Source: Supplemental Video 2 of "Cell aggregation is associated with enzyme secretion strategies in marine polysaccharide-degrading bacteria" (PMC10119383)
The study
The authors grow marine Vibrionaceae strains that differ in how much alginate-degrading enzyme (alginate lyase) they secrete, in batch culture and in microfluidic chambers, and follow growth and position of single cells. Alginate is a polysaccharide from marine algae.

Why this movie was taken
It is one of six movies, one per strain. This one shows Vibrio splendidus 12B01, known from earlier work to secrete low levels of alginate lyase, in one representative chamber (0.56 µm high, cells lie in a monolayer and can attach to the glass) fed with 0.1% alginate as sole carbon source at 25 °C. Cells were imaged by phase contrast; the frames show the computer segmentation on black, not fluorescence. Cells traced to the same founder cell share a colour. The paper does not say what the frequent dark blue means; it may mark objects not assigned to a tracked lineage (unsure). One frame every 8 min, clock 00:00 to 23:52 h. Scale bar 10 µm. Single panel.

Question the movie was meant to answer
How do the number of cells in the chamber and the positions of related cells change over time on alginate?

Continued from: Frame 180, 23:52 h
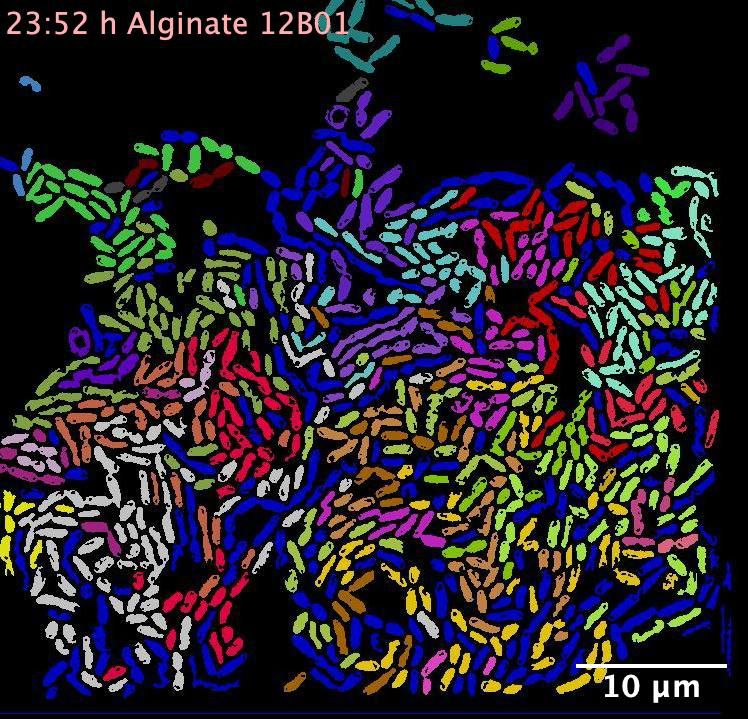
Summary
*Vibrio splendidus* 12B01 must cut alginate outside the cell; from other work, secreted lyases release oligomers that vibrios import and metabolise. Lyase and oligomers are invisible here, so growth is the indirect readout. About 70 scattered cells, nearly all separate founders, began the movie. By 03:04 h they were dividing, but many cells, daughters among them, disappeared, probably by swimming or flow, and roughly 55 objects remained. From about 06:08 h (90–100) more sisters stayed beside each other, and by 09:12 h (roughly 185) they formed loose patches, to which arriving cells also contributed. Some lineages then divided about every 2.5–3 h, while one compact clone slid out of view as a group by 10:40 h. Elongation, division and rearrangement joined patches: the lower central group met the dense side by 12:56 h (roughly 360), and the left patch met the central arm by 16:56 h (roughly 580). Later cells mainly filled gaps and growth slowed, even outside the sheet, ending near 970 in an almost continuous sheet with a few open pockets.

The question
On alginate, cell number dips by about a fifth, then ends about fourteenfold above the start. Doubling takes roughly 4 h from 09:12 to 14:16 h, about 7 h from there to 21:36 h, and longer still at the end. Counts are good to about 10%. Relatives mostly remain neighbours: sister pairs and quartets at 09:12–10:40 h become lineage neighbourhoods by 16:56 h, with interleaved borders at 23:52 h. Dispersal is strongest early and never stops entirely. The movie answers clearly for the trend in number, and partly for relatives' positions, because label swaps, arrivals, unassigned cells and exits from view blur ancestry. It shows one chamber and one strain, so it cannot show whether low lyase secretion causes this clustering.

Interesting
1. Many cells leave before about 03:04 h, but daughters increasingly stay by 06:08 h. Cells may switch from swimming to attachment as they adapt to alginate, or the loose cells may simply wash out first. In *V. cyclitrophicus* ZF270, fewer cells swim on polymeric than on digested alginate (PMC11493405), so a similar response is possible. The change is fairly certain, its cause is not. Test with flagellar and adhesion reporters, non-motile mutants and altered flow.

2. Well-separated cells divide on a roughly 3 h cycle around 10:40–12:56 h, while a small marginal cell stays near 1.65 µm from 09:12 h to the end. Yet in well-mixed alginate this strain did not grow below a threshold density (PMC6792450). Touching neighbours seem unnecessary; diffusing oligomers remain possible. Later one outlying lineage slows too, its length doubling going from about 4 h to about 9 h, so crowding is not the only brake. Moderately sure. Test with a lyase reporter, isolated single cells, changed feeding rate and lyase-deficient mutants beside producers.

3. Rods form end-to-end chains that bend, fold and reopen, sometimes within 8 min (a group opens into a C at 14:56–15:04 h), too fast for growth. The companion movie of *V. splendidus* 13B01, a stronger lyase secretor, shows such chains too, so weak secretion is not required for them. Poles may adhere or separate late while surface attachment stays loose. The motion is clear, the mechanism is a guess. Test with membrane dye, polar-adhesin mutants and stopped flow.

